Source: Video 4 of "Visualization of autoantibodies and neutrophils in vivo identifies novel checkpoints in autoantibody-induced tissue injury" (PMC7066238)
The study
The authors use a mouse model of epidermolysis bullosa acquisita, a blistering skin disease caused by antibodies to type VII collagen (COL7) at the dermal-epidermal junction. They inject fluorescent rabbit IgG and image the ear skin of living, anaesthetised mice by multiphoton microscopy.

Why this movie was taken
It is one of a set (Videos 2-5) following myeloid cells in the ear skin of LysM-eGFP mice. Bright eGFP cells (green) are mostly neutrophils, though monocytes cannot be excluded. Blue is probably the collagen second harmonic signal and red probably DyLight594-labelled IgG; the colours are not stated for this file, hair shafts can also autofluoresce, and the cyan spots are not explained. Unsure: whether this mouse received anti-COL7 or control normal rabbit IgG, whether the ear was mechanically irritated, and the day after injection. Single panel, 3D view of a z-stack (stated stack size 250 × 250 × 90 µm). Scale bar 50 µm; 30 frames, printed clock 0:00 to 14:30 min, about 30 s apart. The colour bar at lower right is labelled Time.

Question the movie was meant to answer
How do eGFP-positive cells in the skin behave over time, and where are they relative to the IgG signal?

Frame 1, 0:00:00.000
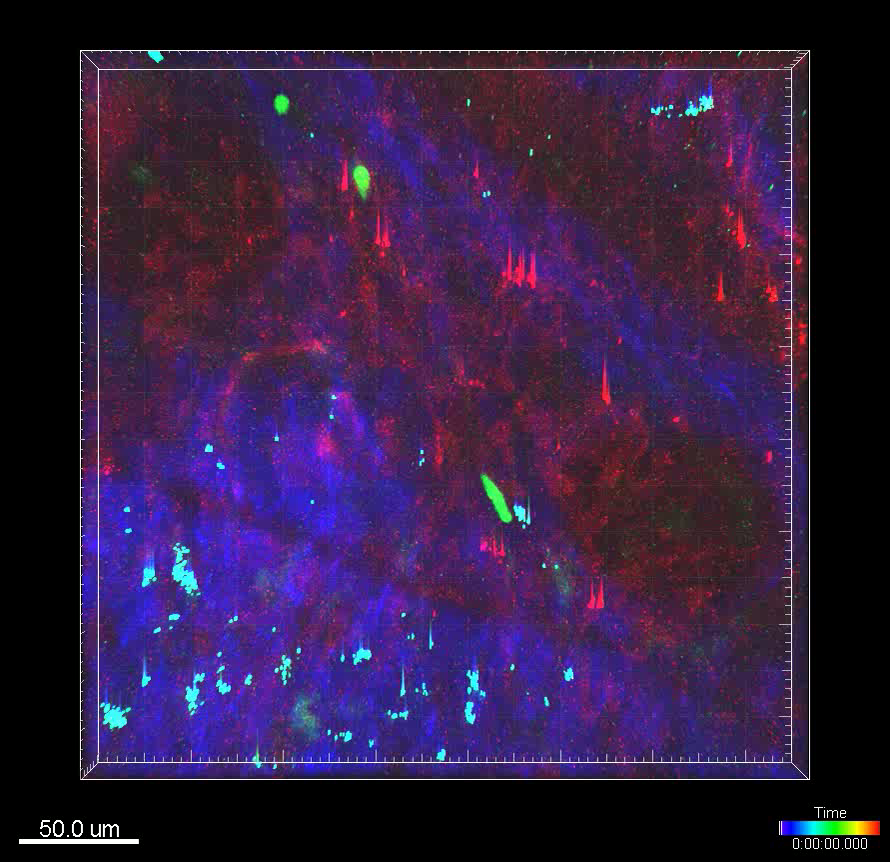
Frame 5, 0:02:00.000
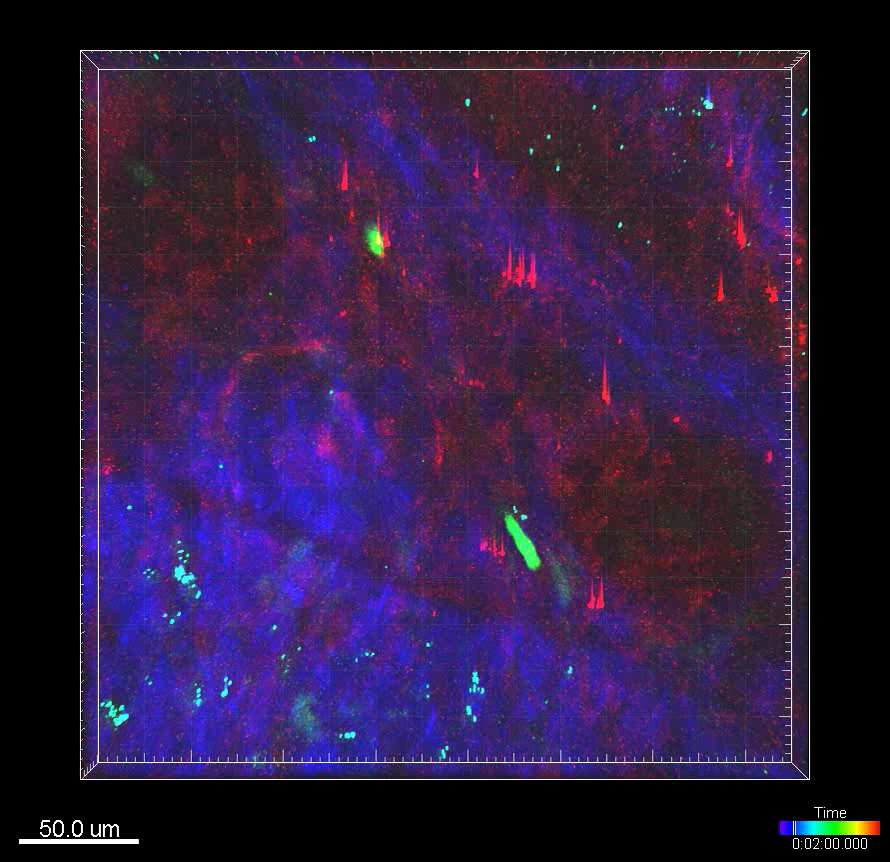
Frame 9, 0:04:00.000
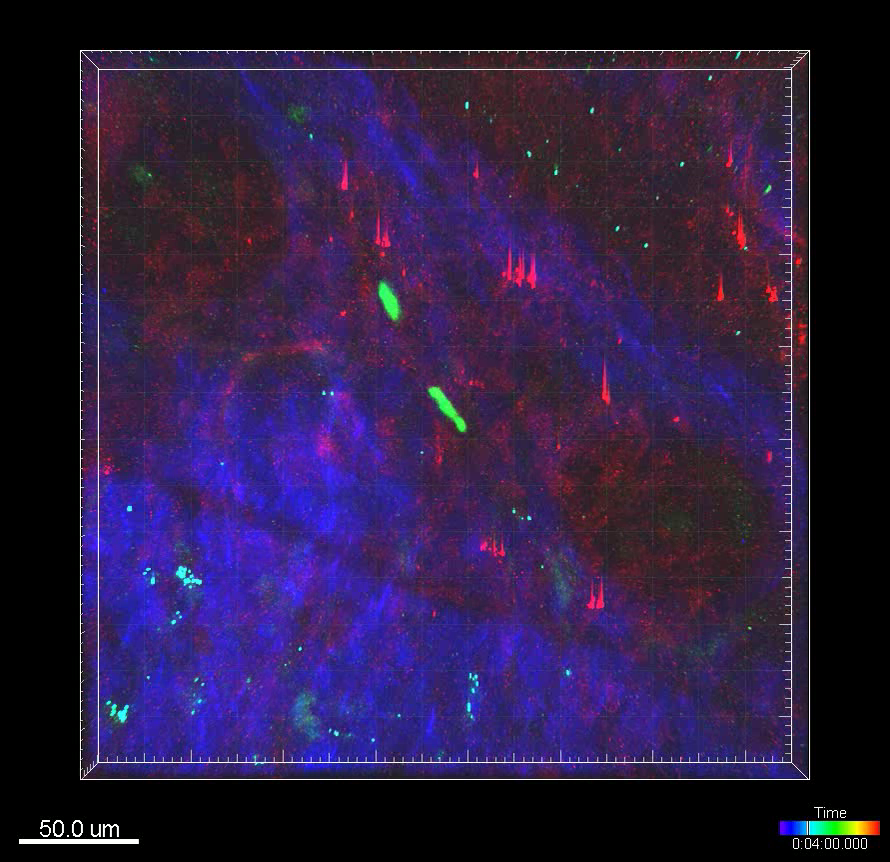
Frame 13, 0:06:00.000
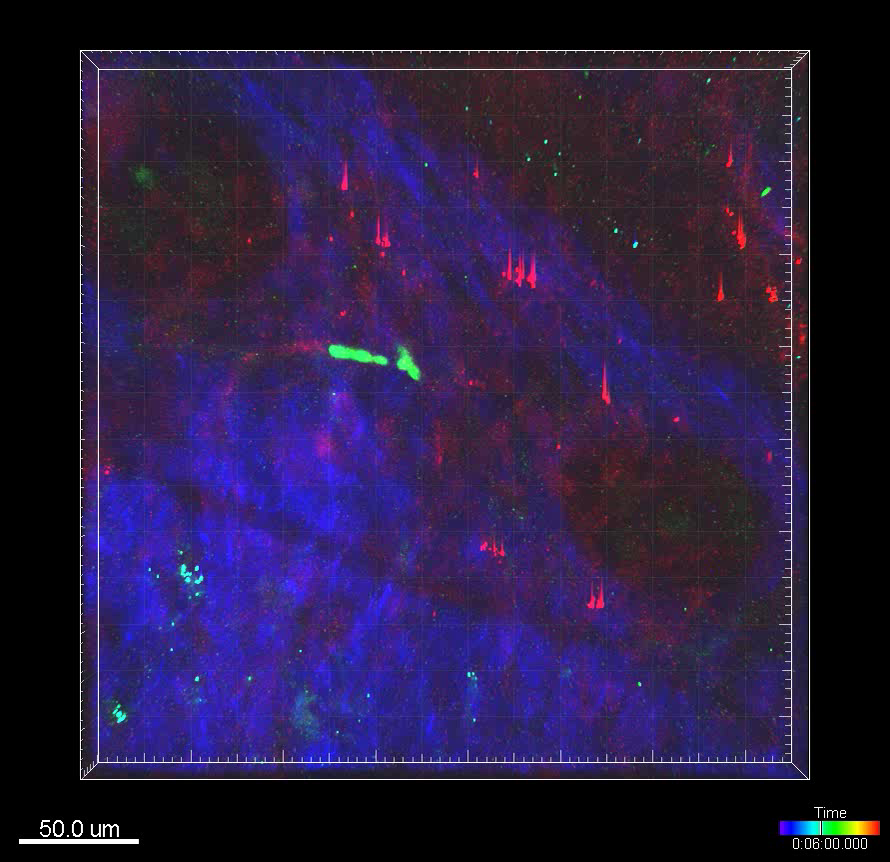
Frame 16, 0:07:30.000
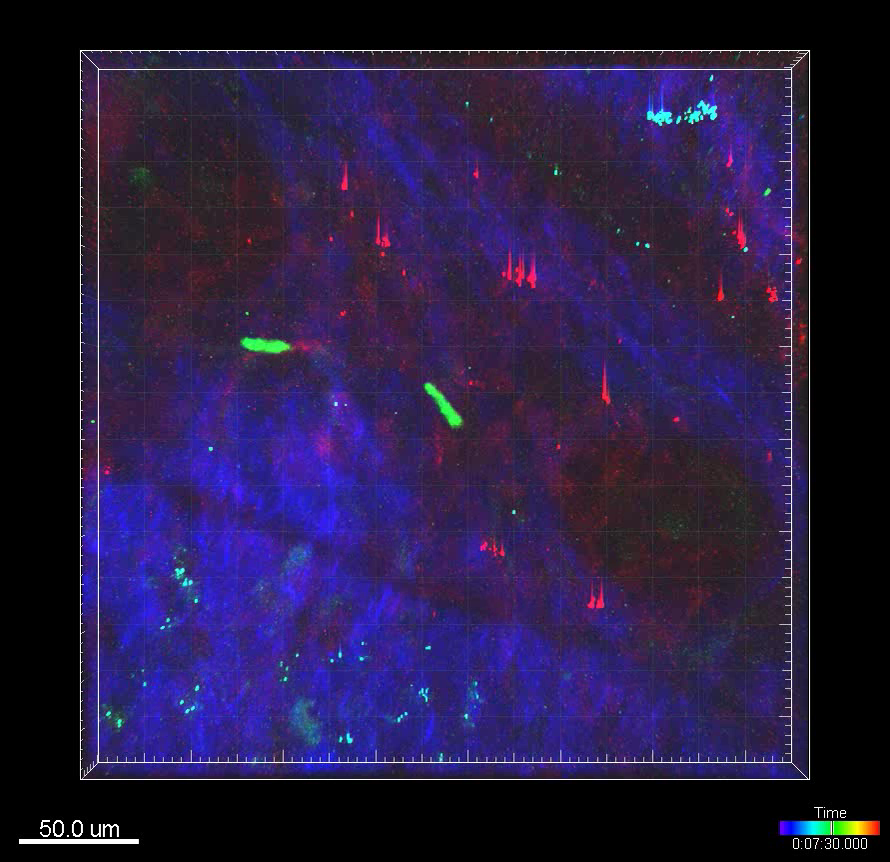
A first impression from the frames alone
A crawling myeloid cell reverses by about 180° on its own track without rounding or making a U-turn. Seen: the long cell advances along its axis until 1:30 (roughly 25-30 µm). By 2:00 it is moving back along the same line, and it then passes its starting position. Through the 30 s samples it stays a rod of about 20-30 µm, never rounds and never lies across the track. The return is faster than the outward run, peaking near 40 µm/min. Established: neutrophils in open tissue often turn by steering an existing front, and a full reversal means the former rear becomes the new front. Inference: a narrow channel may prevent a U-turn and force the actin-rich front and contractile rear to swap ends, with the faster return reflecting an already open path or a stronger cue. The notes call this a slip back; the sustained run afterwards makes it look like a true reversal.

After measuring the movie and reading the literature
White cell reverses inside a Y-shaped skin path
One sausage-shaped white blood cell in living mouse ear skin stopped, backed up along the same narrow path and then left by a side branch, which resembles the back-and-forth crawling of neutrophils inside blood capillaries that others have already described, although no vessel was labelled here.

Limits first: this is one reversal by one cell (1 of 3 elongated travelling cells here; 0 of 26 tracks in Videos 2, 3 and 5). There is no vessel dye, front marker or depth information, and 30 s pass between stacks. A search for a dark lumen along the track failed.

The reversal itself is real. The long eGFP-positive cell moved about 28 µm in 90 s, and by 2:00 was on its way back; it then ran about 71 µm in 150 s, well past its start. The background moved 0.4 px or less, one bright cell was present and its summed green was stable, so drift or exchange of cells is very unlikely. Outward and return paths agree within 0.5 µm at three thresholds. The cell stayed a rod 20-30 µm long and about 5 µm wide, was shortest at the turn, and then extended first from its former rear. That fits a swap of front and rear, but the relative thickness of the two ends does not change consistently, and published reversing cells are longest in the tug-of-war, so the swap is inferred. The return was faster on average (28 against 19 µm/min), but steps overlap; an opened path or stronger cue is untested.

The useful addition is the path. Over frames 1-18 the cells draw a thin Y. The returning cell meets a second cell at the junction, shows a forked tip and leaves by the left arm; the second then shows a forked tip and travels down the arm the first vacated, within 1.5 µm of the same line but consistently to one side. Two of two cells sharing a narrow branched path suggests a fixed track, most simply a capillary (about 60%). A gap in collagen, a follicle border, or slow slipping of a lodged cell remain possible.

The paper does not show this: all six figures were opened, and the text read counts cells in the dermis as extravasated; its supplementary figures were not available. A later study of the model excluded cells in vessels. The behaviour is known: sausage-shaped neutrophils crawl back and forth in skin capillaries around S. aureus beads, and neutrophils reverse or oscillate in microchannels.

Verdict: observation confirmed; narrow fixed path likely; front-rear swap plausible but unproven; reasons for the faster return unsupported. Only the setting is new, in one cell.

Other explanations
(1) Extravascular crawling along a fixed gap in collagen, or along a follicle, nerve or outer vessel wall: about 30%. For: no lumen found, left arm follows the red arc by the presumed follicle, second cell offset up to 1.5 µm; against: near-constant bore and clean Y. (2) Passive slipping of a lodged cell with reversing pressure or flow in a capillary: about 10%, overlapping the capillary account. For: smooth motion both ways in a possible tube; against: slow speed, extension from the old rear, forked tips; flow was not imaged. (3) Fold or U-turn between 30 s samples, or out of the projection plane: about 10%. For: sampling gap, and end width gives no consistent polarity; against: no widening (local width at most 15.8 px, seen before the turn in frame 3) and shortest length at the turn. (4) Two cells exchanged between 1:30 and 2:00: under 3%; one cell present, stable green sum, overlapping positions. (5) Recoil, drift or splice: under 2%; shift 0.4 px or less; the clear focus change comes later. The first reader's reasons for the faster return (opened path, stronger cue) have no evidence.

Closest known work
Nearest: PMC4192594 (opened, passages). Mouse skin neutrophils elongated like sausages crawled back and forth in a linear fashion inside PECAM-1-labelled capillaries under 10 µm wide around S. aureus beads; not noted with sterile beads. Same: shape, calibre, skin, linear back-and-forth movement. Left as new: only the setting (antibody-transfer study, treatment of this mouse unknown), in one cell with no vessel label. PMC8595366 (opened, passages): HL60 cells in straight channels reverse when the rear is stimulated; the rear takes front character and cell length peaks in a tug-of-war, whereas here the cell is shortest at the sampled turn, which differs. PMC4260850 (opened, passages): human neutrophils oscillating in microchannels. PMC10150694 (abstract only): HL60 cells with competing fronts at bifurcations. PMC9606225 (opened, passages): later study in this disease model that excludes eGFP cells found in blood vessels. PMC5742122 (title and opening only): patrolling monocytes, a possible identity.

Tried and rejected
Lumen search: cross profile showed a shallow blue minimum, but the shifted-line control shows it is not distinctive. End width as polarity marker: inconsistent at all thresholds. Brightness as front marker: saturated. Swap, drift and splice rejected. No reversal found in Videos 2, 3 or 5. Literature search for 180-degree reversal in vivo gave no closer match.

